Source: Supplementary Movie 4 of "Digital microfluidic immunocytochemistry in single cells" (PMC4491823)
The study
The authors culture adherent cells in small droplets (virtual microwells) on a digital microfluidic device, deliver growth factor to them by moving droplets, and then usually fix and antibody-stain them to measure signalling in each cell. They also measure the shape and neighbours of individual cells.

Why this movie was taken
Most of the study uses fixed cells; here live cells were filmed on the device. They are MDA-MB-231 human breast cancer cells, starved overnight, labelled with the cell tracer CFDA SE (green, a general dye that marks the cell and does not report signalling), then stimulated by merging a droplet of PDGF-BB (200 ng/ml) with the microwell. Single confocal fluorescence view, 40x objective, no unstimulated control panel. Imaging began one minute after stimulation, one frame every 30 s for 30 min; the printed clock runs from 01 to 30 min (whether it counts from stimulation or from the start of imaging is not stated). No scale bar.

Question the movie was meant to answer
Can individual live cells be followed on the device after PDGF-BB, and what, if anything, changes in their appearance over half an hour?

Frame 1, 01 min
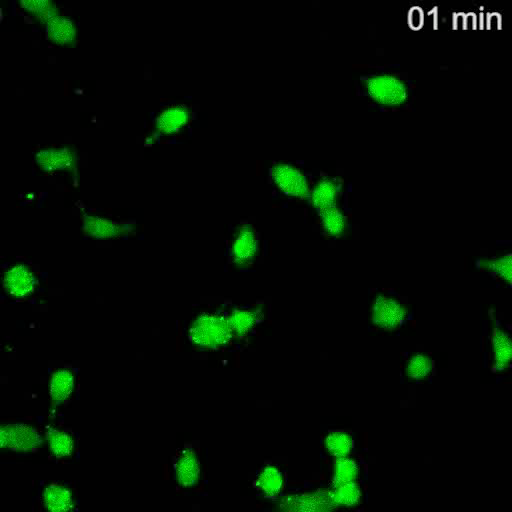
These MDA-MB-231 cells are a mesenchymal-like, motile breast cancer line, overnight-starved to quieten growth-factor signalling and now newly exposed to PDGF-BB. In responsive cells generally, PDGF-BB pairs PDGF receptors, which phosphorylate each other and recruit PI3K and Ras pathways; through Rac, actin can push out ruffles and lamellipodia within minutes. Whether these cells carry enough receptor to respond that way is not shown here. CFDA SE is trimmed by intracellular esterases and then bonds to proteins, so it fills the cell body and marks shape and position, not signalling. Thin lamellae hold little dye and could go unseen.

At the first time point the cells hold the tracer well, which suggests intact membranes and active esterases. Most of the roughly 25 cells are compact, round or oval, probably because they are weakly spread after starvation, while several extend a tapered process, so some already have an elongated, polarised form. Some sit alone; others touch in pairs or short chains, including the central trio, so neighbour contact differs from cell to cell. Bright puncta in a few cells may be vesicles that concentrated labelled protein. Since filming began after PDGF-BB arrived, this is an early reference, not a true unstimulated baseline.

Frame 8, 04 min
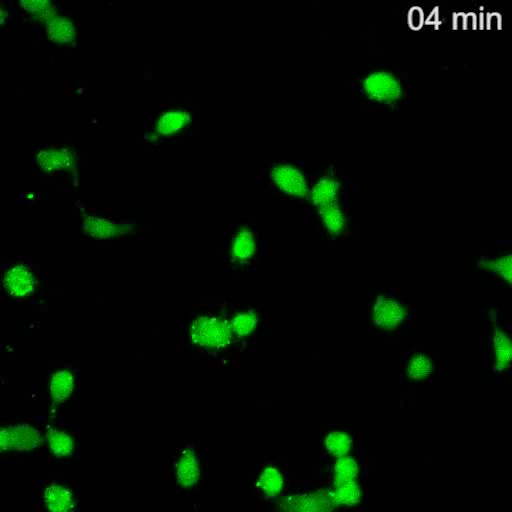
A minority of cells are remodelling their edges while most hold their shape and place, so this is individual cell behaviour rather than movement of the whole field. The isolated cell at upper right shifts steadily by about 15% of its length toward its former pointed end. That point blends into a rounder body, and a faint fringe appears on the opposite side. Probably cytoplasm is flowing into the leading end while actomyosin pulls the rear in, leaving thin retracting membrane behind.

The small partner of the large speckled cell withdraws its outward process over successive frames and becomes rounder, yet stays beside its neighbour. The middle cell of the central trio reshapes its dim fringe into a narrower peak, consistent with rapid actin turnover. The trio's contacts persist.

Protrusion and retraction thus coexist, with no shared spreading response. PDGF-BB could contribute through Rac and Rho, but this line also moves spontaneously, and there is no unstimulated control.

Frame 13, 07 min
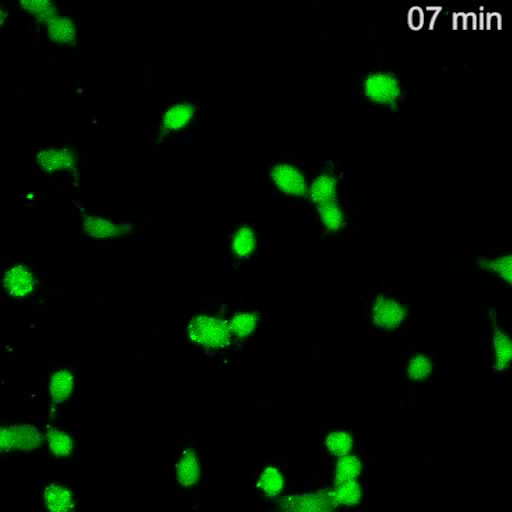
A few cells are now moving by pulling in their rear, while most of the population still holds its shape. The isolated cell left of the trio shows this best. Its trailing tail first loses its blunt, bulbous end and draws into a thin taper while the body stays put. Then, in the last minute or so, the body jumps forward by about a quarter of its length, and the tail is dragged along, thinner but hardly shorter. That pause and jump suggests some adhesions under the tail let go, probably under actomyosin tension, freeing the body to move forward.

The pointed cell below the trio similarly pulls in its frayed rear and becomes rounder, with only a slight advance. The trio's middle cell extends its dim peak while all contacts hold.

The cell at upper right has stopped travelling and grown a short process on the side I took for its retracting rear, so that side may be protruding instead. The speckled cell's partner regains a pointed corner. Such reversals suggest local protrusion cycles, not a synchronised response attributable to PDGF-BB.

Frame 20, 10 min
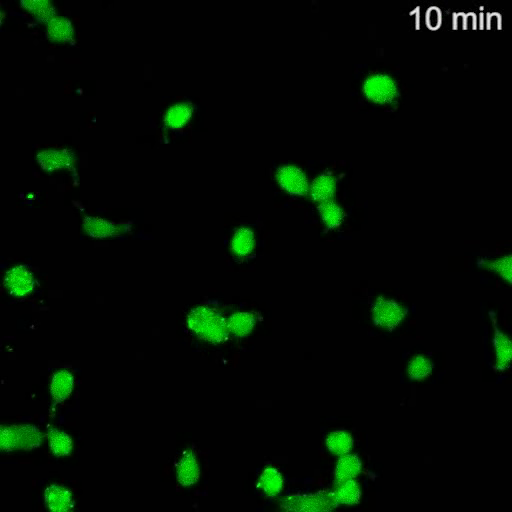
Retraction now dominates among the active cells, although one cell is pushing an edge outward. The trio's middle cell withdraws its dim peak, leaving a thin spike, while its lower neighbour shortens and rounds. The outer cell shifts toward them by about a tenth of its length, shortening the neck between them, which fills with tracer. Their contacts hold, so these cells may be pulling on one another through adhesions, though independent contraction would look similar.

The speckled cell does the opposite: its side away from the lower field broadens, with a faint fringe ahead, while its opposite margin withdraws. This suggests actin-driven protrusion with cytoplasm following, most clearly late in the interval. Its partner's corner shrinks to a fine remnant, probably a retraction fibre.

The isolated cell's tail thins and its tip swings sideways beneath the body, suggesting the tip has let go of its old anchorage. The upper-right cell keeps its short process for the whole interval, although the body barely moves, so the process is not just left behind by travel. Most other cells barely change, so there is still no shared response to PDGF-BB.

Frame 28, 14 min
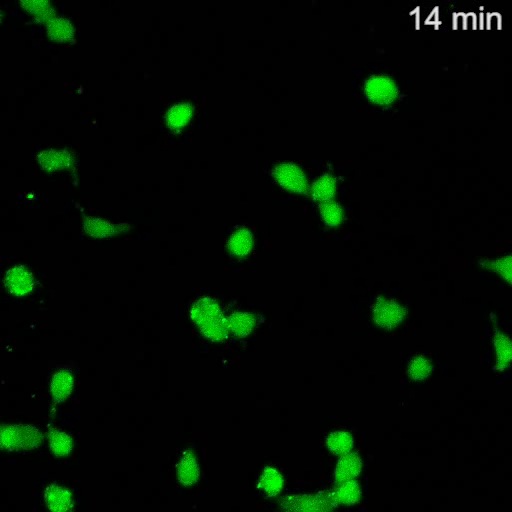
The isolated cell left of the trio is finishing its rear retraction. Its loosened tail folds beneath the body, then shortens to a small nub, while the body barely moves. This supports the idea that the tip had let go. The tail was probably reeled in by actomyosin or membrane tension, while the body stayed held by its own adhesions. The upper-right cell likewise takes in its short process soon after 10 min, and only a faint trace is back by the end.

In the trio, the outer cell reverses its earlier inward shift and elongates away from its partners, mostly late in the interval, drawing out the neck between them. The contact holds. The middle cell's old spike shrinks to a remnant as a new thin one appears nearby, either a fresh protrusion or a fibre left by withdrawing membrane. The cell below the trio begins to broaden, its footprint growing by about 6%.

The speckled cell's upper part advances into its former fringe, consistent with cytoplasm following protrusion. A waist now separates two lobes, so it may be two tightly apposed cells rather than one.

Most other cells hold their shape, so activity remains local and unsynchronised.

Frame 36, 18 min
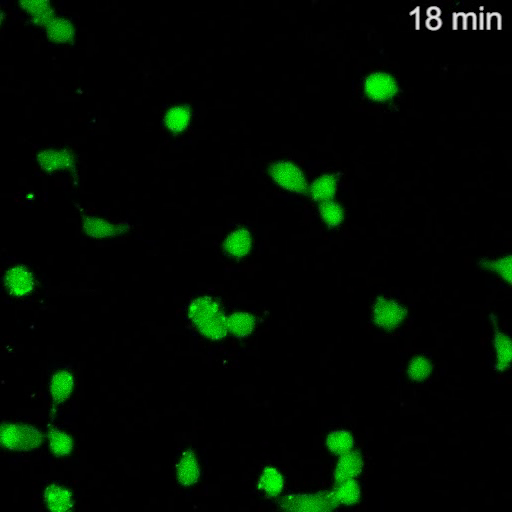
Small displacements continue, and one cell is now spreading. The cell below the trio bulges on its side facing away from the trio and gains another 7% in footprint, about 14% since 10 min. Its tracer dims more than in neighbouring cells, as expected if the body flattens while its edge advances, probably by actin protrusion and new adhesion.

The isolated cell left of the trio reverses: its body backs by roughly a tenth of its length toward the tail nub, which almost disappears as the far end withdraws and the cell rounds. Rear retraction therefore did not commit it to forward travel; its front adhesions probably weakened, letting cortical tension pull it back.

The upper-right cell advances a similar distance away from the lower field, leaving a thin strand behind, probably a retraction fibre still stuck to the surface.

In the trio, the outer cell keeps stretching away while its neck holds. The middle cell loses its newer, upright spike, and its body fills into a pointed corner close to the older spike, so membrane there was still active.

The speckled cell's partner draws its broad outer fringe into a fine strand that briefly reaches farther out, so its rounded body keeps a foothold there. Most other cells hold still, so there remains no shared response to PDGF-BB.

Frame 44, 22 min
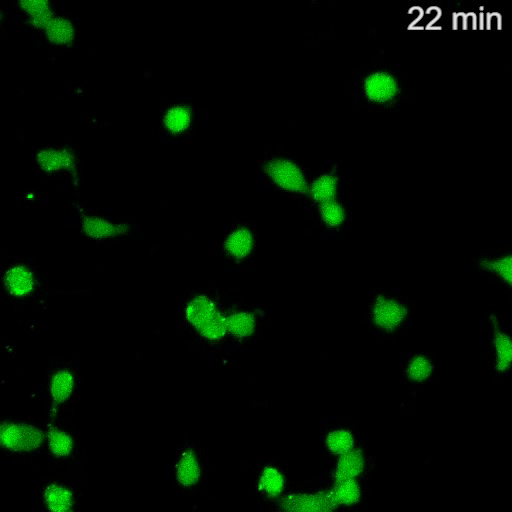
The most active cells are now changing shape rather than travelling, while most of the population stays put. The trio's outer cell continues to elongate away from its partners, and its free end sharpens and advances by roughly a tenth of its length. Its footprint grows by about 10% and the advancing end is dim, so the cell is probably spreading into a thin front as well as stretching. Because the neck still holds, it may be held between traction at its free end and adhesion to its neighbour.

The middle cell pulls its filled corner back toward the body, leaving a thin spike that points more steeply outward. The corner was therefore a brief extension, and the spike may now be a retraction fibre.

The speckled structure's upper lobe shifts slightly outward. The faint fringe between it and the partner, which had nearly faded by 18 min, returns and changes its angle, so this membrane is mobile rather than newly formed. The partner's fine outer strand shortens. The upper-right cell stays in place as its trailing strand shrinks, consistent with a retraction fibre being released or reabsorbed.

After some 20 minutes, the cells still show no shared spreading or migration attributable to PDGF-BB.

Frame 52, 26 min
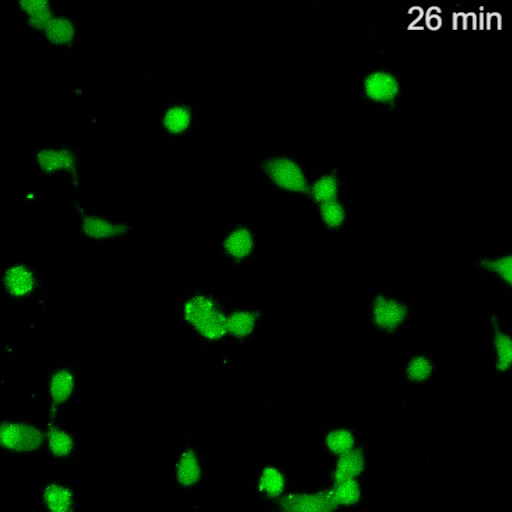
Cell movement has nearly stalled, and what remains is slow edge remodelling in a few cells. The upper-right cell keeps its place but again extends a short, thin process on the side where its strand had shrunk. That strand may therefore not have been fully released or reabsorbed: the cell may be protruding there again, or cytoplasm may be refilling a fibre too thin to hold visible tracer.

In the trio, the outer cell has stopped lengthening; its pointed free end widens slightly instead and stays dim, as if a narrow front were filling out into a flatter edge. Its neck stays attached but grows dimmer, so less cytoplasm bridges the two cells. The middle cell keeps its thin spike.

The speckled structure's upper lobe edges outward a little more, and the faint fringe between it and the partner fades again by the end. Since it faded and returned once before, this more likely reflects membrane moving or thinning than permanent loss. The partner's outer strand has shortened to a small corner.

Most other cells retain tracer and barely change, so the population still shows no shared change in shape or position that could be ascribed to PDGF-BB.

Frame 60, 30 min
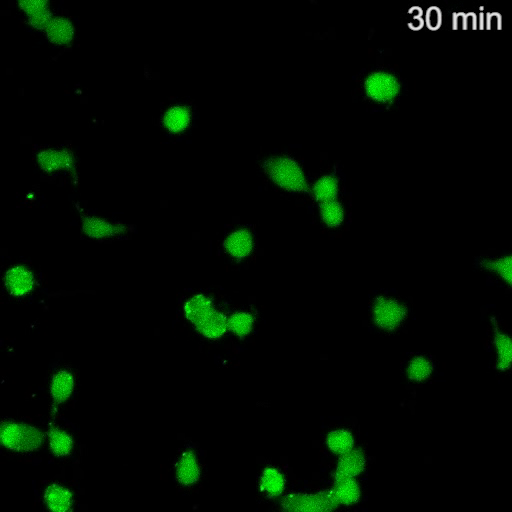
The half-hour ends with small edge retractions in a few cells and almost no travel. The speckled structure's partner gives up its outer corner, which thins to a faint wisp as the cell rounds, probably because cortical tension draws cytoplasm back from still-attached membrane. The trio's middle cell keeps only a fainter spike, and the upper-right cell's short process dwindles again, so neither became a lasting protrusion. The trio's outer cell still broadens slightly and dims, consistent with slow flattening, and its thin neck remains attached.

The speckled structure's upper lobe pulls slightly farther from the lower, deepening the waist. This favours two apposed cells, though one constricted cell remains possible. The faint fringe beside it is visible again, so this membrane persists or re-extends.

Individual cells kept their tracer and could be followed throughout, with local, unsynchronised remodelling. Without an unstimulated control, none of it can be assigned to PDGF-BB; nor does it exclude receptor signalling or thin lamellae, which this dye would miss.

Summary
MDA-MB-231 cells move by coupling actin protrusion to adhesion, rear contraction and release. PDGF-BB can drive this through PDGF receptors, PI3K and Rac where receptor is present. Other work detects PDGFR-β in this line, and its knockdown slowed migration in far longer assays (PMC8489147). CFDA SE reports only the dye-filled cell body. At 01 min the cells were mostly compact, and some had tapered processes. By 07 min a few were pulling in edges: the isolated cell left of the trio had thinned its tail and jumped forward by about a quarter of its length, while the cell below the trio and the speckled cell's partner had become rounder. By 14 min that tail was a nub and the speckled structure had become two-lobed. By 22 min the isolated cell had moved back and rounded, the cell below the trio had broadened, and the trio's outer cell had stretched away from its partners and spread, with its neck intact. From 22 to 30 min travel nearly stopped; the outer cell broadened slightly and other edge changes were small. Most cells barely changed, and contacts generally held. Adhesion and actomyosin tension probably account for these changes, but neither was labelled.

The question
The movie answers this partly. Individual live cells can clearly be followed on the device: the same cells are recognisable from 01 to 30 min, retaining tracer and mostly keeping their positions and neighbours. A minority change shape, with tail loss and rounding (01, 07, 14 and 22 min), lobe separation (07 to 14, deepening by 30 min) and elongation of the trio's outer cell (14 to 22 min). Two cells also spread between 10 and 30 min: the dye-filled footprint grew by about 27% in the trio's outer cell and 20% in the cell below the trio, while eleven other separable cells stayed within about 5%. There is therefore no shared spreading, and no directed migration. Whether PDGF-BB caused any change is not answered, because there is no pre-stimulation frame, unstimulated control or signalling reporter. Thin lamellae could also have been missed.

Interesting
First, cells became rounder by two routes. The isolated and upper-right cells lost about a tenth of their footprint or slightly more, and the speckled cell's partner withdrew its process, as contraction or weak adhesion would give. The cell below the trio retracted first, but then grew rounder by widening, while its signal dimmed more than in most cells. I am confident of the shapes, not their causes, and handling or light stress could contribute. Vehicle-merged and low-light controls, with an F-actin reporter and a myosin inhibitor, would help separate these.

Second, the speckled structure resolved into two lobes as it lengthened. It may be two overlapping or apposed cells, perhaps recent daughters, sliding apart, or one constricted cell. I moderately favour two cells; daughters are a guess. Nuclear and membrane labels with earlier filming would decide.

Third, the trio's outer cell elongated and spread while its neck dimmed but held, suggesting it pulls against its neighbour. The elongation is clear, but force transmission is uncertain, since a passive tether could look similar. Traction-force imaging and laser cutting of the neck would test this: recoil would indicate tension.

